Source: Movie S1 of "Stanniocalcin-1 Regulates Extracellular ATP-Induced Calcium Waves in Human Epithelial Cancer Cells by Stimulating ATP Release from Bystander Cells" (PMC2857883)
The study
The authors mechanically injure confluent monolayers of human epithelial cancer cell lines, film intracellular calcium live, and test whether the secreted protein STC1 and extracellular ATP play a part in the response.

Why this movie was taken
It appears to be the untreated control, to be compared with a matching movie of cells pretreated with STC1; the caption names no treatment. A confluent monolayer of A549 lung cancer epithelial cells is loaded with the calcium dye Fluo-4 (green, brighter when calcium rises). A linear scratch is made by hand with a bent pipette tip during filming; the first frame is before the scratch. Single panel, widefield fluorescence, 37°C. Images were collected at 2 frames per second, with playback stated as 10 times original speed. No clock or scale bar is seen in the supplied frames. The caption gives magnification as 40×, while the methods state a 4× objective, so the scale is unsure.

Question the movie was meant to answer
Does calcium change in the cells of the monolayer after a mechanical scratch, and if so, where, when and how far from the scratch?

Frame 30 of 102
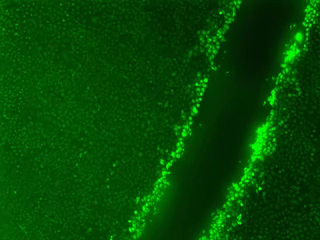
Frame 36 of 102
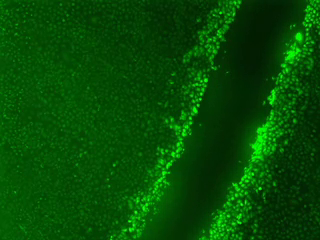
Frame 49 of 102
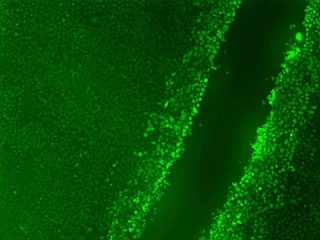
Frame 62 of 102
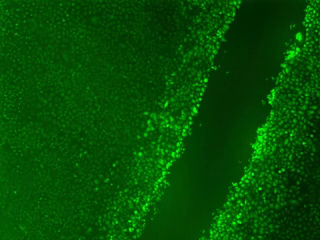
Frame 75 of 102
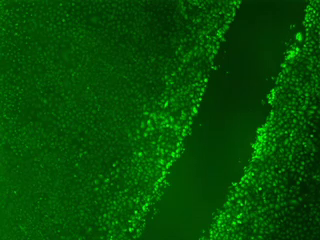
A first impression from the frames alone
The front slows but does not stall, and late recruitment is almost steady: a single burst of ATP may not be enough. Seen: the responding band is still gaining cells in the last frames. The counts in the notes are about seventy, forty and thirty-five new responders in successive 6.5-second intervals, then about twenty in 4 seconds, so recruitment falls and then nearly levels off. Knowledge: after one brief release, the point where a diffusing substance exceeds a fixed threshold slows, stops at a finite distance and then retreats; a source held near constant concentration gives a front that keeps growing as the square root of time. Inference: continued square-root growth plus steady recruitment may favour ongoing release, from leaky margin cells or ATP-induced ATP release, over the one early burst suggested in the notes. Slow IP3 build-up in cells already exposed to the messenger could also give late starters.

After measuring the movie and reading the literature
Slowing wound wave does not require continued ATP
In one film of scratched lung cancer cells, the calcium signal slows while a thinning scatter of more distant cells keeps lighting up; a single burst of ATP could do this, so the film neither shows nor excludes continued ATP release.

What is untested comes first: ATP was not imaged, apyrase was not added after the wound, and filming ends 38 s after the scratch. Cause is inference throughout, from one untreated A549 movie.

What is seen: cells at the torn margin brighten at once and the responding band widens. After frame 62 cells still join on the left, and 43 of 59 lie ahead of the local front at the lowest threshold (28 of 36 at the strictest); 7-11 lie at or behind it. So late recruitment mostly extends the zone. Recruitment falls from 77 to 43, 33 and 18 per 6.5 s, or 87 to 32, 21 and 13 at the strictest threshold. Whether it then levels off cannot be decided from so few cells. Compression also interferes: 11 of the 59 late left onsets fall on keyframes 73 and 97, about 3 being expected. This smears timing and flatters the impression of steady recruitment.

Whether the front stalls depends on its definition. The left half-plateau contour barely moves after frame 62 (late exponent 0.03-0.14), whereas the 20% contour keeps growing (0.37-0.43) and the 60-75 px shell is still brightening at the end. Responding area thins with distance.

The first reader took continued growth as favouring sustained release. That does not follow. For a source several thousand times above threshold, plausible from cell ATP and the paper's 0.5 uM sensitivity, one burst should still advance at 120 s, with near-square-root growth during the film. With equal parameter numbers, burst forms fit better than square-root growth in 12 of 12 contours, or 10 of 10 with an edge offset, though these overlap within one movie. Against the burst: free-fit diffusion is too fast in all 12 contours, the model lags early, and it explains the flat half-depth only if cell variability is added. Sustained release remains possible.

Elsewhere, slowing recurs on one usable side each of S3 and S5; S4 with STC1 does not slow over 15 s. The paper's Figs 1B and 6B already show control waves levelling near 270-320 um and then receding, and it proposes STC1-promoted bystander ATP release. The nearest opened outside paper, PMC5982755, reports an ATP- and P2Y2-dependent scratch wave weakening out to about 500 um. What is left is a description of sparse late responders in one movie. Low interest.

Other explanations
1. Sustained release from leaky margin cells, about 17%. For: left 20% contour exponent 0.37-0.43 at all three thresholds and outer shells still rising. Against: worse fit than a burst in every contour; half-depth flattens. Not excluded: degradation, threshold spread or adaptation were not modelled.
2. Needed ATP-induced ATP release in this control, about 10%. For: the paper proposes STC1-promoted release; S4 keeps advancing. Against: front speed and responder density both fall here; linear growth fits poorly. A true regenerative model was not fitted.
3. Slow IP3 build-up in exposed cells as sole cause, about 7%. For: 7-11 late left cells are at or behind the local front. Against: most are ahead; but the ATP field is unseen, so delayed starters beyond the visible front remain possible.
4. Codec artefact as main cause, about 5%. For: mild clustering of late onsets at keyframes 73 and 97, so some timing is wrong. Against: 48 of 59 late left onsets fall elsewhere, and the trend survives at higher thresholds.

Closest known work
Nearest opened: PMC5982755 (passages): Fluo-4 scratch of breast cancer cells, wave to about 400-500 um, blocked by apyrase and a P2Y2 antagonist, response weaker with distance. Source PMC2857883 (opened): plots these waves and proposes STC1-promoted bystander ATP release. What is left beyond them is only a per-cell description of late sparse recruits in one A549 movie. PMC13738708 (abstract only): endothelial laser wound, front slows and ends at 197 um, kinematics consistent with ATP diffusion. PMC4686426 (passages): ATP from wounds, variable MCF-10A calcium response at equal ATP. PMC8307140 (passages): lytic bursts versus slow ATP release in osmotically shocked A549; no scratch wave. PMC5640625 (search result only): distal astrocyte wave by ATP diffusion. A recalled Handly and Wollman release-and-diffusion paper was not found.

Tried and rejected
My earlier statement that onsets do not cluster at keyframes was wrong and is withdrawn: they cluster mildly at the lowest threshold. Infill as the main source of late cells: rejected for most. Pure square-root and linear growth: poorer fits than burst forms. 'The main body stalls' as a general statement: narrowed, since it holds for the half-plateau contour but not for shell brightness. Unreliable contours in S2, S3 left and S5 right: not used.

